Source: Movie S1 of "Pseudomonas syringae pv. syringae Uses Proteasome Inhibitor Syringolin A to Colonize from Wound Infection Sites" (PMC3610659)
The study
The authors infect leaves of the wild tobacco Nicotiana benthamiana with bacteria that make syringolin A, a proteasome inhibitor, or with mutants that cannot (ΔsylC), and compare the course of infection. Part of the work compares the motility of the two strains in culture and in leaves.

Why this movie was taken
It is the culture condition, before any contact with the plant, for the wild-type strain (WT-GFP, strain PsyB728a); a companion movie shows ΔsylC. Bacteria expressing GFP (green) were grown in NYG liquid medium and filmed by confocal microscopy in a hanging droplet, at the edge of the droplet. Single panel, no plant tissue, no printed clock or scale bar. It covers 200 s in 101 frames, so about 2 s per frame. The caption gives the frame as 512 × 512 µm, but the file is 512 × 512 pixels and the paper gives bacteria as 1–2 µm long, so this scale is doubtful.

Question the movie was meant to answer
Do wild-type bacteria move in liquid culture, and how many of them?

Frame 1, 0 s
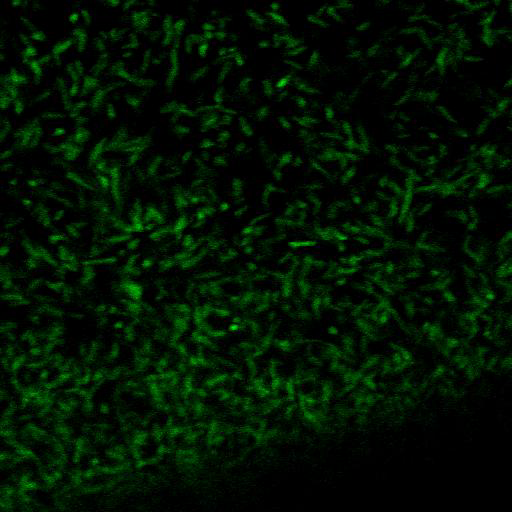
Each green-fluorescent body here is a wild-type *P. syringae* cell, filled with GFP and suspended in nutrient medium with no plant present. In this species, cells are known to swim with a small tuft of polar flagella, rotary motors driven by ion flow across the inner membrane, while chemoreceptors bias their turns and reversals. On leaves, such swimming helps bacteria reach openings and spread through wet tissue. Syringolin A acts on the host proteasome, so with no host in the drop, this film tests the swimming machinery itself and gives a baseline to compare with ΔsylC.

The population is dense right up to the droplet's edge, beyond which the field is empty. Cells point in all directions, with no shared alignment that would suggest strong flow, and are packed most closely in a band beside the edge. Oxygen attraction, capillary flow or the drop's geometry could each explain that band. Short rods and round spots are probably cells lying flat or seen end-on. The longer streaks and arcs may be swimmers smeared during the scan, though chains or overlapping cells would look similar. The few crisp, bright cells may be slower or better focused. GFP marks cells, not flagellar activity, so one frame cannot show what fraction swims; displacement between frames must.

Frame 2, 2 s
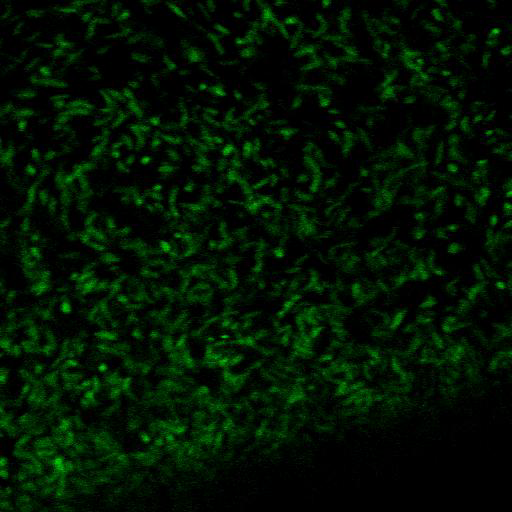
The population reshuffles almost completely within 2 s, as expected if a large share of these wild-type cells is swimming. I cannot confidently match rods or spots between the frames, even in the sparser region away from the edge. The droplet boundary holds its place, so movement of the whole field is not the cause. Brownian motion should carry a 1–2 µm cell only about a body length in this time, whereas flagellated pseudomonads typically swim tens of µm per second.

The cells still point every way, which fits independent swimming better than strong shear, but uniform flow or cells tumbling through the thin focal plane could contribute. With no tracks to follow, neither speed nor the motile fraction can be read here. The dense band beside the edge persists although its cells have rearranged, so it is probably not a fixed deposit. The crisp rod in mid-field is gone, so its sharpness was no sign of being stuck.

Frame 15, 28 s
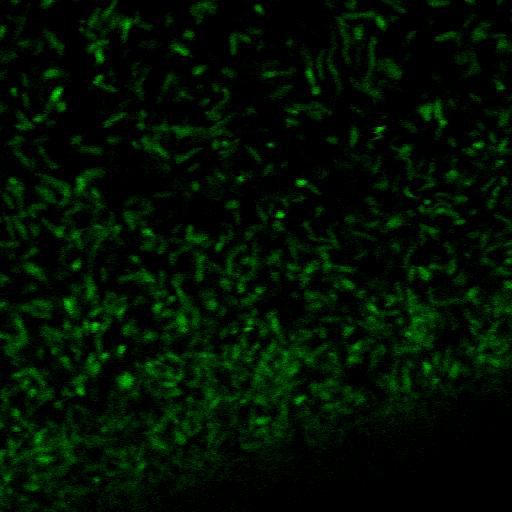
The population keeps mixing at full pace for the whole 26 s, so the motion was not a brief disturbance. If swimming drives it, the flagellar motors are still being powered, and oxygen and nutrients are probably not yet limiting. No cell can be followed, and none clearly holds its place, so I see no sign of a large stuck fraction. Failure to track cells still does not prove that each one swims.

Small groups of roughly parallel cells form and dissolve within seconds, such as the streaks now far from the edge, while their neighbours point elsewhere. This qualifies the earlier picture of purely random orientation. In other dense bacterial suspensions, swimmers align briefly through collisions and the fluid they push, but local eddies could do the same here.

The edge band neither thickens nor empties steadily while its members change, which suggests arrivals and departures nearly balance. Slow build-up by evaporation or oxygen-seeking could be missed over this time.

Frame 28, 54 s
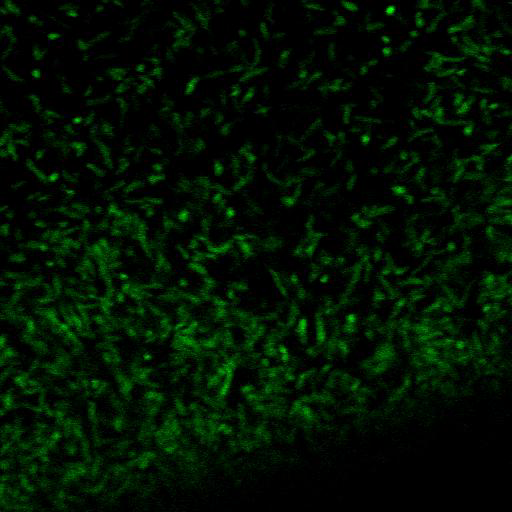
The population keeps rearranging, with no sign over these 26 s that the cells are tiring, settling or sticking. Still no cell can be followed and none clearly holds its place, so this supports a largely mobile population without giving a motile fraction.

Local crowding fluctuates within seconds. At 40 s the cells left open patches just inside the dense edge band, and within 2-6 s others had filled them. Swimmers that jostle and push fluid past one another produce such clumps and gaps in other dense suspensions, and probably do here, though small eddies or a shift in the cells' depth could also contribute.

Even the most conspicuous bodies pass through. A very bright one at 44 s, about twice a rod's width, is absent at 42 and 46 s; it was perhaps a small clump or a GFP-rich cell crossing the plane, too brief to be stuck there. A thin, straight file several cell lengths long at 46 s is gone by 48 s. It may be cells in line by chance, an unseparated chain, or a fast swimmer stretched by the scan.

The crowding farther inside the drop at 54 s has built up over only about 4 s, so I see no lasting migration.

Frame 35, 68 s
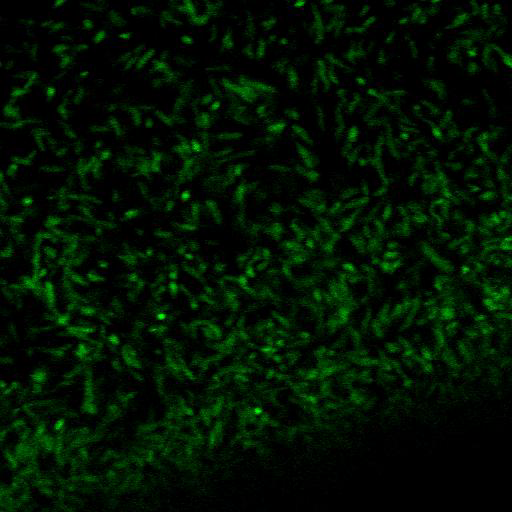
The swimmers, if swimming is what drives the mixing, show no loss of vigour: cells still exchange places between successive frames, and even the brightest rod, conspicuous at 66 s, cannot be identified 2 s later. That fits continued motor power, but still gives no motile fraction.

At 56 s, cells across a patch many body lengths wide lay roughly parallel, and by 58 s that order was lost. Collisions and shared fluid disturbances probably align neighbours briefly until their own turning scatters them, though a passing eddy could do the same. Crowding has also thinned in that patch and risen elsewhere inside the edge band, while the band itself persists. These changes show no regular period.

A long curved body at 60 s is absent at 64 s. It may be neighbouring cells lying end to end, an undivided chain crossing the focal plane, or a swimmer stretched by the scan.

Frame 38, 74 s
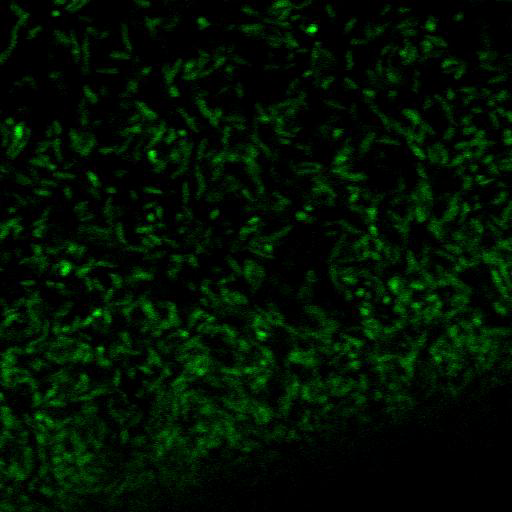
The cells continue to exchange places faster than the 2 s sampling can follow, so the swimming machinery, if it is the driver, still shows no decline. Body size suggests why tracking fails: the field is only about 40 body lengths across, so if these rods are 1-2 µm long it spans some tens of µm, far less than the caption implies. A swimmer as fast as *P. putida*, about 30 µm per second in liquid (PMC9765564), could cross much of it between frames.

Small clearings a few body lengths wide also turn over this quickly. One beside a dense clump near the edge at 70 s has filled by 72 s, and another has opened farther in by 74 s. Beside it lies a group of round profiles, probably rods seen end-on, which would mean cells also point and perhaps swim through the focal plane. Vertical eddies could tilt them too.

Long curved bodies recur at 72 and 74 s, in different places, so they are not isolated oddities. Touching neighbours, cells near division, undivided chains and scan-stretched swimmers are all possible.

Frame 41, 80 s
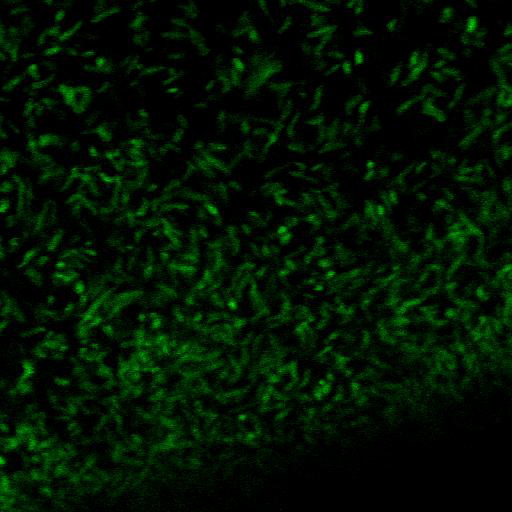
The cells in the edge band now show that crowding does not pin them. At 76 s many lay side by side, pointing steeply toward the droplet boundary, and by 78 s that order had broken up into mixed directions while the boundary stayed put. In other dense suspensions, swimmers pushing on shared fluid form such short-lived streams, and probably do here, though a passing eddy could turn them together.

A smaller bundle of long, slightly curved bodies appears farther inside at 80 s, with no counterpart at 78 s. Swimmers smeared by the slow downward scan should look long mainly when they lie steeply, yet up to now almost as large a share of the flat-lying bodies is long, nearly a fifth of each. Most long bodies are therefore more likely rods lying end to end or overlapping, or cells near division, than scan smears. For this one bundle I cannot choose.

The clearing of 74 s has filled by 78 s. Mixing shows no slowing, but the fraction of cells swimming under their own power remains unmeasured.

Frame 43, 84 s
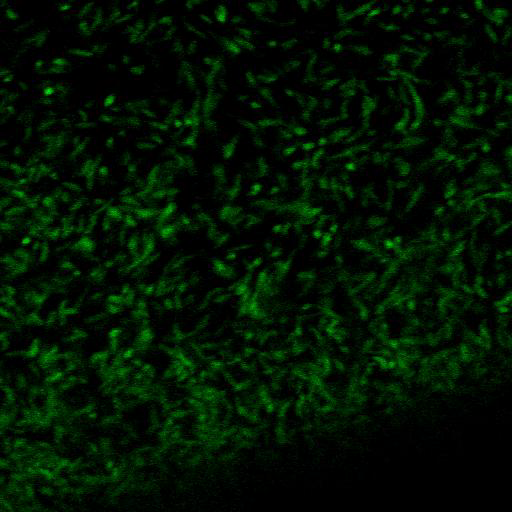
The cells meet without staying together, so this dense culture shows no sign of building lasting aggregates. A compact, hollow-centred cluster in the sparser interior at 80 s cannot be found at 82 s, and the bundle of long, curved bodies has likewise given way to short rods and round profiles. Strong cell-to-cell adhesion should have kept such groups recognisable. Their loss fits free cells crossing paths, although a whole group could have left the thin focal plane.

At 84 s, two long neighbours farther inside bend the same way, side by side, with no counterpart at 82 s. They could be rods meeting end to end, a pair of undivided chains, or steep-moving swimmers whose images the scan stretched along a shared curved path; an eddy could also have carried the cells. One frame does not favour any of these.

The edge band persists and mixing has not slowed, so nothing here adds to the estimate of how many cells swim.

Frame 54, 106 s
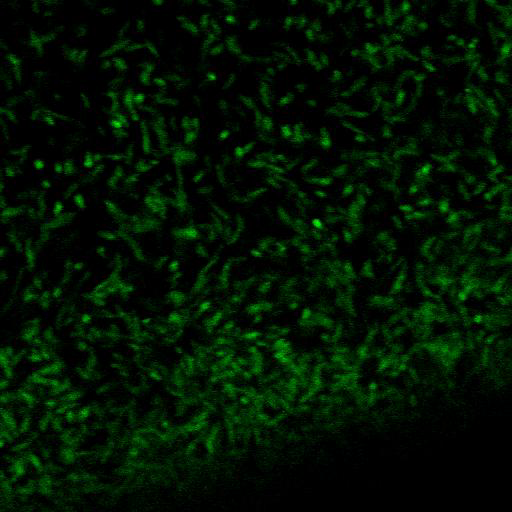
The cells are past halfway through the film and still reshuffle too fast to follow, so 22 more seconds bring no visible loss of mobility. Intense blue excitation is known to slow or stop swimming in other bacteria, yet no growing set of stationary cells appears here. Either the dose is harmless, or cells pass through the imaged plane too briefly to be damaged and are replaced from the rest of the drop.

Crowding inside the edge band still comes and goes. Cells leave a gap there at 92 s, others occupy it by 96 s, and the region is sparser again at 106 s, so I read no lasting migration toward the edge. A tight knot of round profiles at 98 s is gone by 102 s, again arguing against strong adhesion.

At 106 s a thin, nearly closed loop surrounds another cell in the sparser interior. It may be a swimmer's tightly curved path or several cells circling in a small eddy, but one frame cannot separate these from a chance arrangement. The motile fraction remains unmeasured.

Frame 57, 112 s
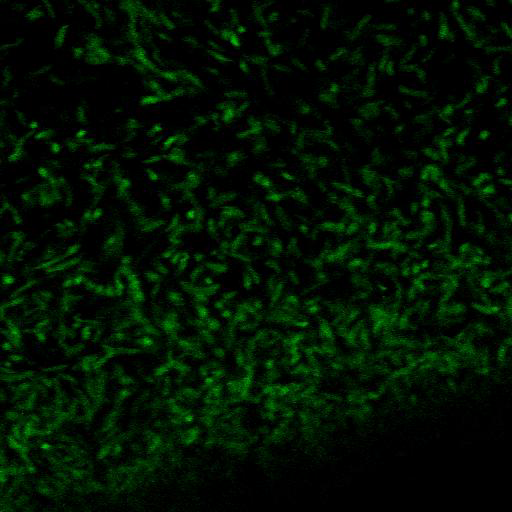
The cells keep reshuffling within every 2 s step, and the loop seen at 106 s is gone by 108 s. Any circling was therefore brief, which argues against a lasting eddy at that spot but cannot tell a turning swimmer from a chance arrangement.

Local order is just as short-lived. At 110 s, long cells just inside the crowded band lie roughly parallel to the droplet edge, and by 112 s shorter rods in mixed directions occupy that patch. Swimmers probably align through collisions and shared fluid motion, then scatter, though passive shear could also line up rods.

At 112 s a long, irregular file with side branches crosses the sparse interior, where nothing similar lay at 110 s. Its uneven brightness and branching suggest several cells converging or overlapping rather than one undivided chain. Crowding reaches farther inward at 108 s and is looser there by 112 s, so I see no net migration and still no motile fraction.

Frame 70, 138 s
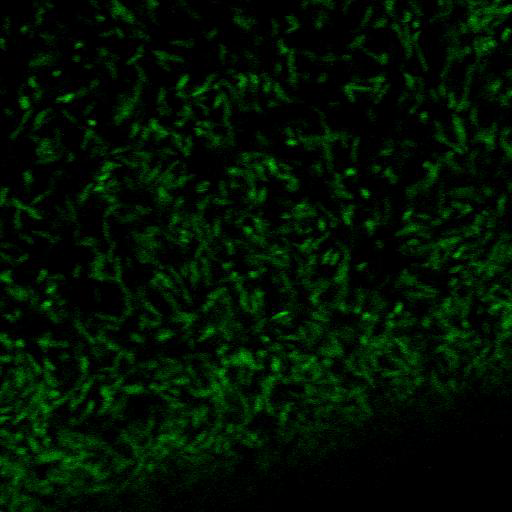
The cells are still being exchanged throughout the drop at 138 s, without visible slowing or a growing stationary set. *P. syringae* depends on respiration, and in a sealed channel a dense culture of other swimmers slows as it uses up its oxygen (PMC9145994). If swimming drives the mixing, cells in the sparser interior apparently still have enough oxygen to power their motors, perhaps because the stirring carries it inward from the air boundary.

Contacts remain brief: a knot of round profiles in the interior at 116 s has gone by 120 s. At 134 s, bright, straight bodies, some about twice their neighbours' length, lie side by side in the sparser region inside the crowded band. Such bodies may be single cells close to division, since growing rods roughly double in length. At 136 s long cells there form a steep stream many body lengths long, and by 138 s it has scattered. Swimmers probably follow one another briefly, though a small current could line them up.

The gaps of 138 s, one bordered by a thin winding file, fall within earlier fluctuations, and the edge band persists. I see no net migration and still cannot estimate a motile fraction.

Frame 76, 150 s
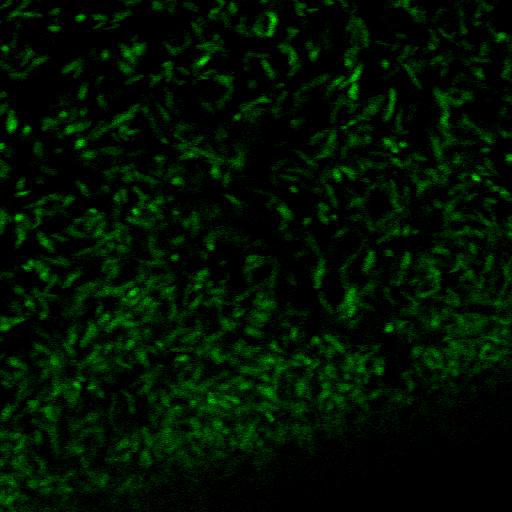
The cells redistribute within seconds, far too fast for growth or death to explain. Pseudomonads take an hour or more to double, so clumps and gaps here must come from movement within the drop or through the focal plane. At 144 s cells left a hollow just inside the edge band, with a thin layer still lining the boundary, and by 146 s others had largely filled it.

Some long cells in the interior share a steep direction at 148 s, but order of that strength is common by chance in a field this crowded. It is stronger at 150 s, when steep, long, curved bodies border a newly opened clearing nearby and meet at a bright clump, perhaps swimmers converging or cells drawn in by a small eddy.

A strongly curved body in the edge band at 144 s has gone by 146 s. Swimming bacteria are known to curve near surfaces, but a bent chain is possible. Mixing has not slowed, and the motile fraction remains unmeasured.

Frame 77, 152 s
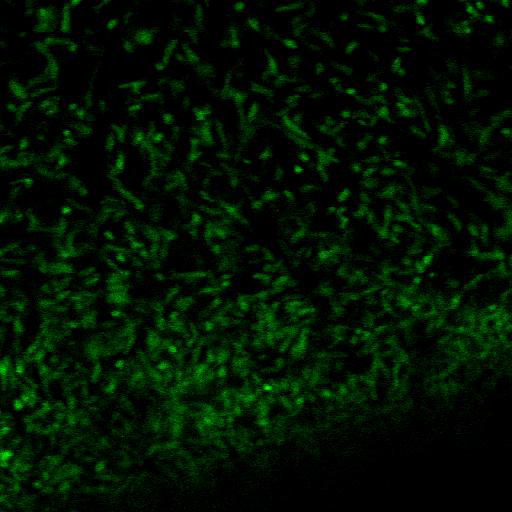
The cells disperse the converging group of 150 s within one 2 s step: the long, curved bodies and their bright clump are gone, and short rods with mixed directions occupy much of the clearing they bordered. That is too brief for a stable aggregate or a lasting eddy at that spot, though cells leaving the focal plane could also erase the group.

Just inside the crowded band, some bodies at 152 s are broad blocks, several cell widths across, with no counterpart at 150 s. Such a block could be several rods packed side by side, or one rod displaced sideways during the scan. A flagellated rod drives itself mainly along its long axis, so sideways displacement would suggest that neighbours or local flow were carrying it. Fine stripes do not decide between these, because ordinary rods carry them too. Even where smear is real, it would report movement but not who powers it.

The edge band persists, mixing has not slowed, and the motile fraction remains unmeasured.

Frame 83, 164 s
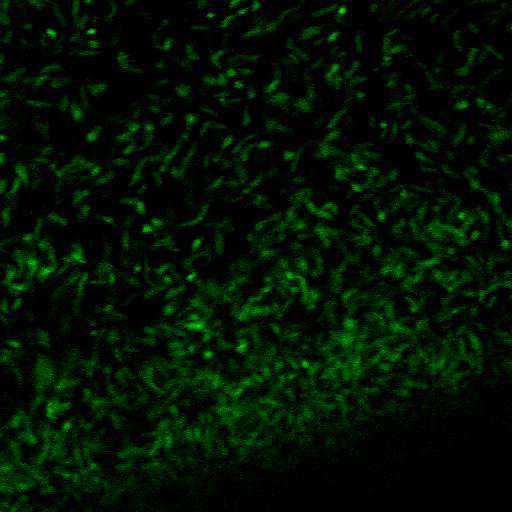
The cells crowd a patch just inside the edge band at 158 s, a few lying steeply side by side, and by 160 s they have left a clearing several body lengths wide in part of it. Others refill it by 162 s, and by 164 s it is sparse once more. Passive diffusion evens out density, so gaps that keep reopening suggest energy is still being supplied. Swimmers may leave together as a brief stream, although local flow or a shift in depth could also empty the imaged plane.

The broad blocks of 152 s have given way to separate rods by 154 s. A few short, parallel rods at 156 s are lost by 158 s, and a ring-like cluster at 162 s by 164 s, so neither packing nor meeting holds cells together.

At 164 s many interior cells share a slanted direction, but their neighbours do not. Mixing has not slowed, and the motile fraction remains unmeasured.

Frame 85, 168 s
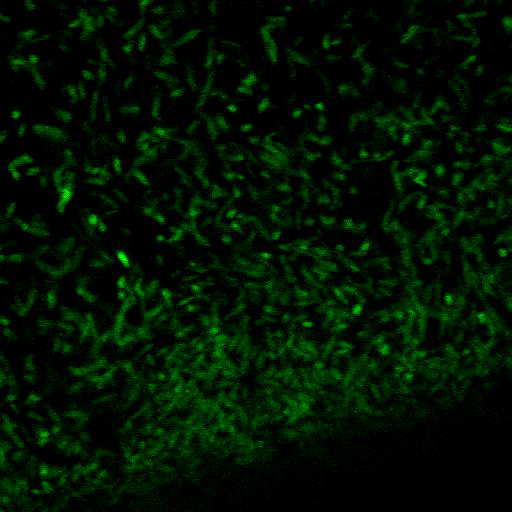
The cells open and partly refill another gap within seconds. At 166 s a steep, nearly empty lane, about two body lengths wide and several long, runs from the interior toward the edge band, where cells were already sparse at 164 s. By 168 s rods lie across much of it. Medium must fill such a lane as cells leave, so either swimmers moved out through the liquid or flow brought cell-poor medium into the imaged plane. Refilling so narrow a lane needs only modest speed, so the stronger sign of fast movement is that neighbouring cells are also unrecognisable after 2 s.

A bundle of long, parallel bodies at the lane's inner end at 166 s has gone by 168 s, when cells form a narrow loop nearby, perhaps only by overlapping. One unusually bright rod beside it may carry more GFP or lie in better focus; brightness does not report swimming.

The edge band persists and mixing has not slowed, leaving the motile fraction unmeasured.

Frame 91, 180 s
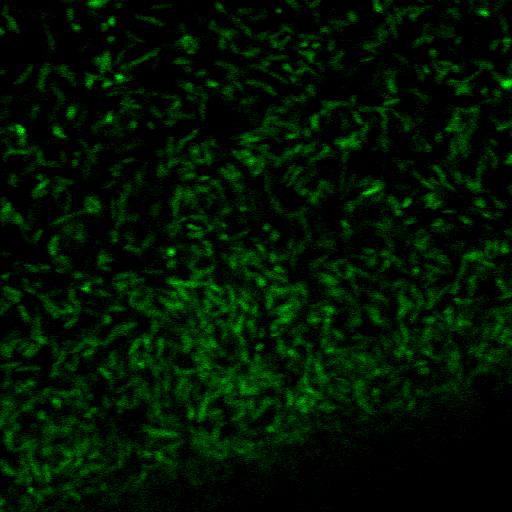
The cells change faster than the crowding they create. From about 166 to 176 s the region inside the left part of the edge band stays loosely populated, although no rod in it can be recognised from one frame to the next. Cells then fill it unevenly, and by 180 s crowding reaches well into the interior. Density therefore can outlast its individual members by several seconds, as expected if many cells enter and leave a patch in near balance. Swimmers that turn often could do this, since they lose direction and redistribute slowly as a group, but slow circulation or a shift in depth could as well. So large sparse regions can last while small clearings turn over within 2 s.

At 176 s a fan of parallel, slightly curved bodies lies beside the sparse region, and by 178 s it is gone, so alignment is briefer than crowding. The inward spread is within earlier fluctuations, mixing has not slowed, and the motile fraction remains unmeasured.

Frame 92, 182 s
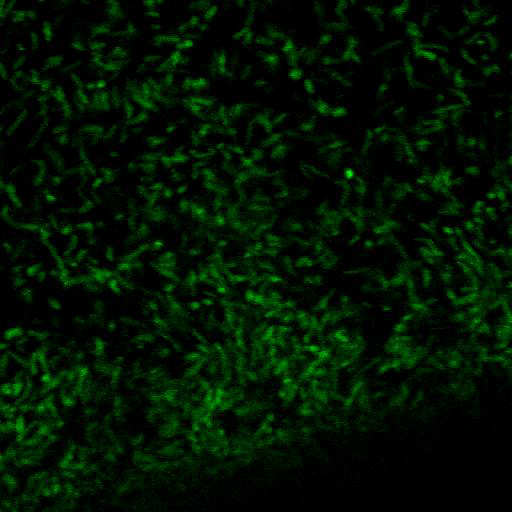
The cells again turn over faster than the crowding they form: no rod can be matched across these 2 s, yet the crowded patch inside the middle of the edge band stays populated. This supports the idea that arrivals and departures nearly balance there. Toward the left the balance fails, and cells leave a clearing many body lengths wide between the interior and the band, where rods were scattered at 180 s. Crowding can therefore last seconds in one place and thin within one step in another, as expected if cells leave as a group, by swimming or in a local current, or shift out of the focal plane.

A long, kinked file now borders that clearing. Its sharp bends and uneven brightness suggest separate cells meeting end to end by chance, rather than one undivided chain. Within the crowded patch, rods point in mixed directions at both times, so that crowding does not depend on cells lining up. Mixing has not slowed, and the motile fraction remains unmeasured.

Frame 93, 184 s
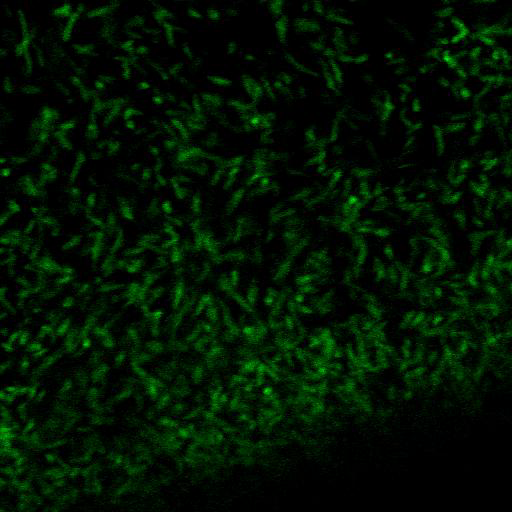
The cells refill the broad clearing of 182 s within one 2 s step, and rods now lie across it at about the density of their surroundings. The clearing was several body lengths across even at its narrowest, so Brownian motion within the imaged plane, at about one body length in 2 s, should not have filled it. The newcomers point in mixed directions, which fits many swimmers entering independently better than one aligned stream. Cells could also have come from just above or below the focal plane, a much shorter trip, or been carried in by a current.

The long, kinked file beside the clearing has broken up into unrelated short rods, which supports a chance meeting of separate cells. The interior farthest from the edge stays patchy, with sparse lanes, so density there again outlasts its members. The edge band persists, mixing has not slowed, and the motile fraction remains unmeasured.

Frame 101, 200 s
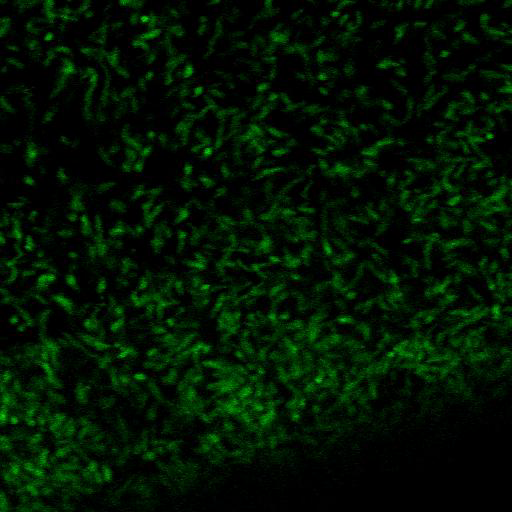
The cells end the film still mixing at full pace: none can be matched across the last 2 s, and no stationary set has built up over 200 s. Near the end they show their most swirl-like order. At 190 s rods inside the edge band line up along an arch, lying flat over its top and steep down its flank. At 192 s a crowded patch remains on that flank, although its members have changed and few still run steeply, and by 194 s directions are mixed. Dense swimmers are known to form such brief vortices, probably by pushing on shared fluid, but a passive eddy could look the same.

The edge band has slowly gained cells: its GFP signal ends roughly a tenth above its early level, with most of the rise by about 100 s, while the sparser interior shows no clear trend. Attraction to oxygen, trapping near the surface and evaporation could each add cells there, and a small shift in depth could mimic it. Wild-type cells therefore move vigorously in culture, probably mostly by swimming. Counting swimmers would need faster sampling and a non-flagellated control, and syringolin A's role needs the ΔsylC comparison.

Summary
Wild-type *P. syringae* cells mixed vigorously in liquid culture for 200 s. In this species, polar flagella driven by ion flow are known to power swimming, and swimming is probably the main driver here. The fine pattern of cells after 2 s was no more like the starting pattern than after 40 s, while the droplet boundary stayed within about one body length. Static bacteria of the same strain in a leaf colony keep almost their whole pattern over one frame. No stationary set built up, so the cells showed no sign of tiring, sticking or running out of oxygen.

Mixing also gave the crowd short-lived structure. Neighbours a few body lengths apart aligned weakly on average, more strongly in brief patches (56, 76, 110, 136, 190 s), and lost that order within about 2 s. Gaps opened and refilled (144-146, 182-184 s). Knots of cells came apart, which argues against strong adhesion. Crowding sometimes outlasted its members (166-176 s). A dense band beside the edge persisted as its cells changed, and its GFP signal rose by roughly a tenth, mostly by 100 s, so arrivals slightly outweighed departures or the imaged depth shifted a little.

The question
Partly answered. Wild-type cells clearly move. Cells that only diffused, even allowing for loss through the focal plane, should keep roughly a third to a half of the larger clumps and gaps in the interior over 2 s (somewhat less if they diffuse faster than assumed); the film keeps almost none. No patch could be found shifted as a unit by up to about eight body lengths, so a slow current carrying neighbours together is unlikely to explain the turnover. Faster or finer stirring is not excluded.

How many swim cannot be counted. Fewer than about one cell in a hundred can be fixed in place in the interior, so nearly all are mobile, but a swimmer cannot be told from a cell stirred by its neighbours. In the companion movie, ΔsylC cells away from the edge also lose their fine pattern within 2 s, so losing syringolin A does not visibly abolish movement in culture. That drop is sparser, so speeds cannot be compared.

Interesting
1. Cells align in brief bundles and arches (56, 76, 136, 190 s). This could be collective swimming, through collisions and shared fluid motion. Fairly sure of the weak alignment, which exceeds that between unrelated frames; unsure of the cause. Test: film at 50 frames per second or faster, diluting the culture and adding passive beads and a non-flagellated mutant.

2. Cells keep a dense band beside the edge while its members turn over, and the band slowly brightens. Oxygen attraction, trapping of swimmers near surfaces, evaporative flow or droplet geometry could explain it. Sure that it persists, moderately sure of the rise, unsure why. Test: vary oxygen outside the drop, seal it against evaporation, and compare chemotaxis and non-flagellated mutants in z-stacks.

3. Long, curved bodies recur (60, 74, 112 s). They could be touching or overlapping rods, cells near division, undivided chains or swimmers stretched by the scan. Scan stretching should favour steep bodies, but steep and flat ones are long equally often, so it is probably a minor cause. Rapid loss favours chance contacts, low confidence. Test: fast camera imaging with a membrane dye, and fixed cells to measure true lengths.

